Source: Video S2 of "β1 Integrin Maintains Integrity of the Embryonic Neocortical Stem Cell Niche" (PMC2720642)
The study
The authors ask what part binding between laminins and β1 integrin receptors plays at the ventricular surface of the embryonic mouse neocortex, where the neural stem cells (radial glia) have their cell bodies. They apply a β1 integrin blocking antibody or an isotype control (ITC) antibody from the ventricular side.

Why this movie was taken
It is the ITC control of the slice experiment. Wild-type E14.5 brains were electroporated in utero with membrane-targeted (farnesylated) eGFP, which outlines a subset of cells; 300 µm living slices were cut 24 h later, and a drop of matrigel with ITC antibody was placed in the lateral ventricle. Single greyscale panel: eGFP by multiphoton (850 nm, 25× objective), each frame a projection of a 40 µm z-stack. The recording is stated to last 10 h; stacks were collected every 2 min, but the file has 61 frames, so the interval between frames is uncertain. No clock is visible in the two frames checked. The first frame reads "itc control"; the last has no label and looks denser and brighter, for an unknown reason. Scale bar 25 µm.

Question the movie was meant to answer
How do the labelled cells and their processes look and behave over the recording with control antibody?

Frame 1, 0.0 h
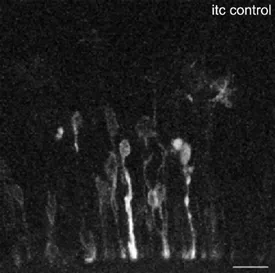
The ventricular zone of the embryonic neocortex is a pseudostratified epithelium built by radial glia, the neural stem cells. Each one anchors an apical endfoot at the ventricle and sends a basal process toward the pia, while its nucleus travels between the two: S phase away from the ventricle, mitosis at its surface. Endfeet are held to their neighbours by cadherin-based junctions; the study asks whether laminin binding to β1 integrin also helps hold them there. The isotype antibody should leave that binding intact, so this slice shows baseline behaviour, including any effects of slicing and imaging.

At the start, the labelled cells appear anchored. Several apical processes run nearly parallel down to bright endfeet aligned along one level, the ventricular surface. The farnesylated eGFP rims cell bodies around darker interiors, probably nuclei. Bright ones sit from close to the surface to about 80 µm above it, and dimmer ones up to nearly 100 µm, as expected of unsynchronised nuclear migration. Basal processes are mostly too faint to follow. Farther from the ventricle, a branched cell without a visible apical attachment is probably a multipolar intermediate progenitor or young neuron. One process is beaded beneath rounded, bright bodies, which could mean stress or simply local varicosities; a single frame cannot decide.

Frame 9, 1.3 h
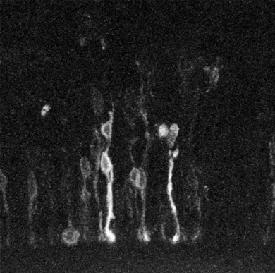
A radial progenitor that already had its cell body near the ventricle has rounded up at the surface, probably entering mitosis. It is tapered until about 0.7 h, then becomes a sphere roughly 12 µm across by 1.2 h, with a thin process still rising from it. That is expected of radial glia, which round apically while keeping a basal fibre; no division is visible yet, and chromatin is unlabelled.

Its neighbours stay anchored: the whole tissue drifts together, but endfeet remain aligned at the ventricle and the paired bodies above them keep their height. On the brightest process, a second cell body appears by 0.5 h below the first, and the upper one becomes angular beside a process pointing toward the pia. A nucleus may have moved in, but a change in the imaged depth could also reveal another cell.

The multipolar cell shows fewer branches, consistent with remodelling. The beaded cell keeps its endfoot while its process thins to near-invisibility just under the bright bodies, so stress or detachment of the soma remains possible.

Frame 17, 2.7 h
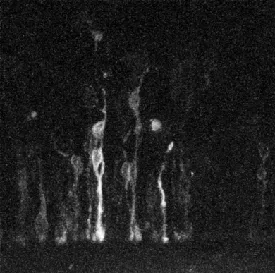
The cell that rounded up completes cytokinesis at the ventricle. It elongates along the surface at 1.5 h, and at 1.7 h a bright membrane partition crosses its middle, perpendicular to the ventricle, with a dimmer daughter on either side. In other work on mouse neocortex most apical divisions cleave this way, so that each daughter can keep part of the endfoot [PMC4309187]. By 1.8 h the pair has narrowed, and one bright foot with a faint strand above it remains easy to follow.

Beside it, interkinetic nuclear migration brings another progenitor apically. It is first clear at 1.8 h, and its cell body moves from about 30 to 18 µm above the ventricle by 2.7 h, leaving a tapered basal process behind. That is expected of a G2 nucleus, though cell-cycle phase is unlabelled.

The brightest and paired progenitors keep their endfeet aligned. A soma appears on the central long process from about 2.0 h, either by nuclear movement or a change in imaged depth.

The second bright body above the beaded process dims at 2.2 h, returns at 2.3 h and is lost again by 2.5 h, while the endfoot stays at the surface. Such flicker points to changing imaged depth more than to degeneration. The multipolar cell also fades, probably leaving the imaged depth.

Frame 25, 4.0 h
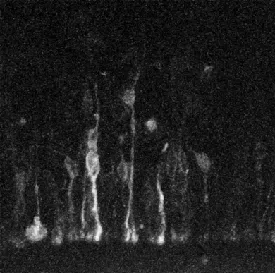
The progenitor that was descending at 2.7 h reaches the ventricle and divides, completing the apical leg of its nuclear migration. Its soma is an oval at 3.2 h and a sphere about 12 µm across by 3.3 h. It widens along the surface at 3.8 h, as in anaphase elongation, and by 4.0 h a bright membrane partition crosses its middle, perpendicular to the ventricle, with a lobe on each side. Cytokinesis therefore begins about 40 min after full rounding. The partition runs up into a thick stub that joins the thin basal process, so the process is kept through division, but which daughter will inherit it is not yet clear.

Its neighbours keep their endfeet aligned at the ventricle, so the control epithelium still holds its apical attachments. Another soma becomes clear about 55 µm up from 3.3 h, club-shaped above a thin apical process, either moving in or coming into depth.

The beaded cell's process dims almost completely at 3.5 h and recovers, its second bright body briefly reappears at 2.8 h, and its endfoot persists. This flicker fits a cell at the edge of the imaged depth better than steady degeneration.

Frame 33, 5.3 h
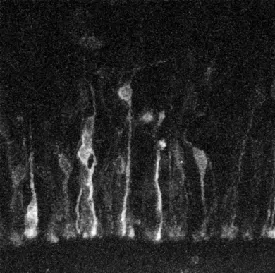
The division at the ventricle leaves two sister cells that rearrange from side by side to one above the other. At 4.2 and 4.3 h a bright membrane partition still separates two lobes. By 4.5-4.8 h it has tilted, so that the daughter carrying the basal process lies above, with a tapered soma about 20 µm up, and its sister sits below as an oval about 10 µm above the surface. Together they form a column with a bright foot. In other work one daughter inherits the mother's basal process and moves its nucleus away from the ventricle ahead of its sister [PMC4309187], which fits this order. The upper daughter probably reaches the ventricle past its sister, but its apical process is not resolved.

In the paired progenitors, a gap beside the lower soma, also seen before 3.2 h, reopens at 4.2 h and stays open. Probably one apical process runs past the neighbouring soma with an unlabelled cell between them. Their endfeet stay aligned at the ventricle, as do those of other progenitors.

The beaded cell's process is broken at 5.2 h but bright and longer at 5.3 h, again as expected of changing imaged depth.

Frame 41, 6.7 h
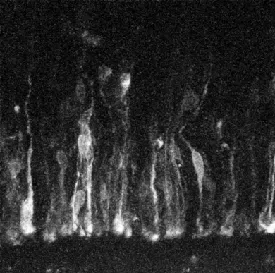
The control slice still shows anchored endfeet, while cell bodies above them remodel. The two sisters from the division at the ventricle stay stacked in one bright column, the lower still against the surface and the upper now with a long, distinct basal process, supporting re-established radial polarity.

The central long cell changes sharply. Its rounded soma, about 100 µm above the ventricle, brightens within 10 min at 6.3 h, and by 6.7 h it is a narrow, compact body about 5 µm wide, without the basal branch seen at 6.0 h. The upper part of its apical process fades while its endfoot becomes more prominent. Condensation of a failing cell would look like this, but so might a contracting soma or another body overlapping it; the endfoot does not let go.

In the paired progenitors, the gap closes at 6.2 h, as it did earlier, so overlap of labelled membranes is as likely as movement of an unlabelled cell. By 6.7 h an oval soma lies between their apical processes, centred about 25 µm above the ventricle; its path is not resolved.

Near the beaded cell, a rounded profile at the surface at 5.8 and 6.2 h could be mitotic, but no division is seen. The beaded process vanishes at 6.0 and 6.5 h and returns each time, favouring depth changes over degeneration.

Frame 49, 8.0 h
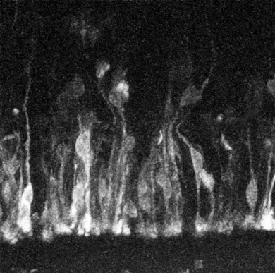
Interkinetic nuclear migration continues in the control slice. A spindle-shaped progenitor, first clear at about 7.0 h, carries its soma apically from nearly 50 µm at 7.2 h to 28 µm at 7.8 h, about 30 µm per hour, then slows to about 25 µm by 8.0 h, with a thin basal process above it. This rapid descent fits G2 movement, in other work linked to dynein or actomyosin [PMC2791877].

Nearby, another progenitor is spherical at the surface from 6.8 to 7.3 h, then loses that shape by 7.5 h, so it probably passed through mitosis, although it lies at the edge of the field and no daughters are resolved. In the column of sisters, the upper, process-bearing soma now lies about 27 µm up and the lower about 15 µm, a basal shift of only about 5-7 µm since 4.5 h.

The soma between the paired processes shows no net descent. The central long cell's compact bright body persists. A dimmer, rounded soma appears just below it from about 7 h, so the process that is clear again beneath may belong to this second cell.

Beside the club-shaped progenitor, a second soma about 40 µm up emerges and brightens steadily. More somata and processes become visible, through depth change or rising eGFP. Endfeet stay aligned, indicating preserved apical adhesion.

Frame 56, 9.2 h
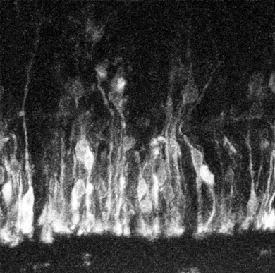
Interkinetic nuclear migration slows before reaching the ventricle in the spindle-shaped progenitor. Its soma moves only from about 25 to 19 µm above the surface, changing from a spindle to a shorter pear below a clearer basal process. It has not rounded up, so it could be paused in late G2, although cell-cycle phase is unlabelled.

The column of sisters stays against the ventricle, with the upper soma still only about 25 µm up, so neither daughter has made a clear basal departure. Among the neighbouring progenitors stacked on near-parallel apical processes, the upper soma holds its level, while the lower rises about 5 µm around 8.3 h; dark spaces between them probably hold unlabelled cells. The second soma beside the club-shaped progenitor becomes very bright and compact, and its own bowed apical process is now clear down to the ventricle, so it too is anchored.

Apical processes and ventricular endfeet brighten widely and gradually. The ventricle and the outer tissue hardly brighten, which argues against a simple rise in gain and suggests accumulating eGFP, though imaged depth could contribute. No followed cell visibly lets go: with control antibody, apical anchorage persists beyond 9 h.

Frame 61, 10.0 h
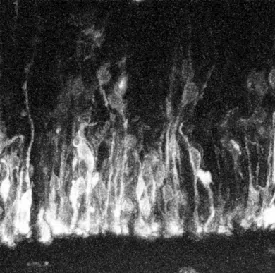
Apical anchorage holds to the end of this control recording: the aligned endfeet stay at the ventricle while the cells above them remodel.

In the stacked progenitors, the upper soma stays at a similar height but becomes slanted and thickens and branches basally from 9.7 h. A membrane-rimmed sphere about 4-5 µm wide also appears on its shoulder. It persists to 10.0 h, whereas blebs in other cells usually retract within minutes, so it may be a stable swelling, a vacuole or a neighbour's process curling past. A bright bulge beside the apical process below also persists, perhaps a local swelling or an overlapping cell.

The bright soma beside the club-shaped progenitor stays compact and irregular while its bowed process still reaches the surface, so mild stress is possible, but not detachment.

The spindle-shaped progenitor neither descends further nor rounds up. Its soma remains about 20 µm above the ventricle and its outline blurs into neighbouring processes, so nothing here confirms that it is in late G2. The column of sisters stays against the ventricle, while the basal process above it bows sideways by a few µm, probably as surrounding cells shift.

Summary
Radial glia span a pseudostratified epithelium, each held at the ventricle by an endfoot while its nucleus migrates between basal S phase and apical mitosis. With control antibody, followed endfeet stayed aligned at the surface, most of them to 10 h, while somata moved and changed shape above them. Two divisions are resolved. One progenitor rounded at the surface by 1.2 h and showed a membrane partition perpendicular to the ventricle at 1.7 h. Another descended from about 30 µm, was spherical at 3.3 h and partitioned by 4.0 h; its daughters then stacked, the one carrying the basal process above its sister. A spindle-shaped cell descended from nearly 50 to 28 µm between 7.2 and 7.8 h, then slowed and stayed near 20 µm without rounding. Rounding to cytokinesis took three to five frames, which fits roughly 10 min between frames better than 2 min and supports the stated 10 h. Late in the movie, labelled membranes became brighter and denser while the ventricle and outer tissue hardly did, so accumulating eGFP or depth is more likely than gain.

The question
Largely answered for this slice. With control antibody, labelled progenitors keep apical processes and endfeet at the ventricle while their somata migrate, divide and re-elongate. Frames at 0.0, 2.7, 5.3, 8.0 and 10.0 h show the persistent apical alignment; 1.2–1.7 and 3.3–4.8 h show division, and 7.2–7.8 h the fast descent. No resolved process visibly detaches. A detachment would be visible in such recordings: in the companion movie with blocking antibody, a bright progenitor's apical process breaks and leaves its soma with a short stub above the surface. That is one slice of each kind, and depth changes and late crowding here could hide single retractions. Showing that laminin–β1 integrin binding is needed for anchorage requires processes counted across slices.

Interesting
1. After division at about 4.0 h, the process-bearing daughter sits above its sister, as in other work where it leaves first [PMC4309187]. Yet the two somata shift basally only about 5–7 µm between 4.5 and 8.0 h, and the column stays against the ventricle to 10 h. Crowding or slice conditions may slow departure. Good confidence in the stacking until about 6 h, moderate later as the column saturates, low in the cause. Test with H2B and FUCCI reporters in sparsely labelled cells.

2. The central long cell's soma brightens abruptly at 6.3 h, becomes a compact body and loses its basal branch, while its endfoot stays. It may be dying or contracting, or another body may overlap it. Moderate confidence in the change, low in the cause. Test with a caspase-3 reporter and full-depth stacks.

3. A membrane-rimmed sphere about 4–5 µm wide appears on a stacked progenitor around 9.7 h and persists to 10.0 h. It could be a vacuole, stable bleb, or overlapping process. Low confidence. Test with faster, higher-resolution stacks, plus dextran uptake and an actin reporter.

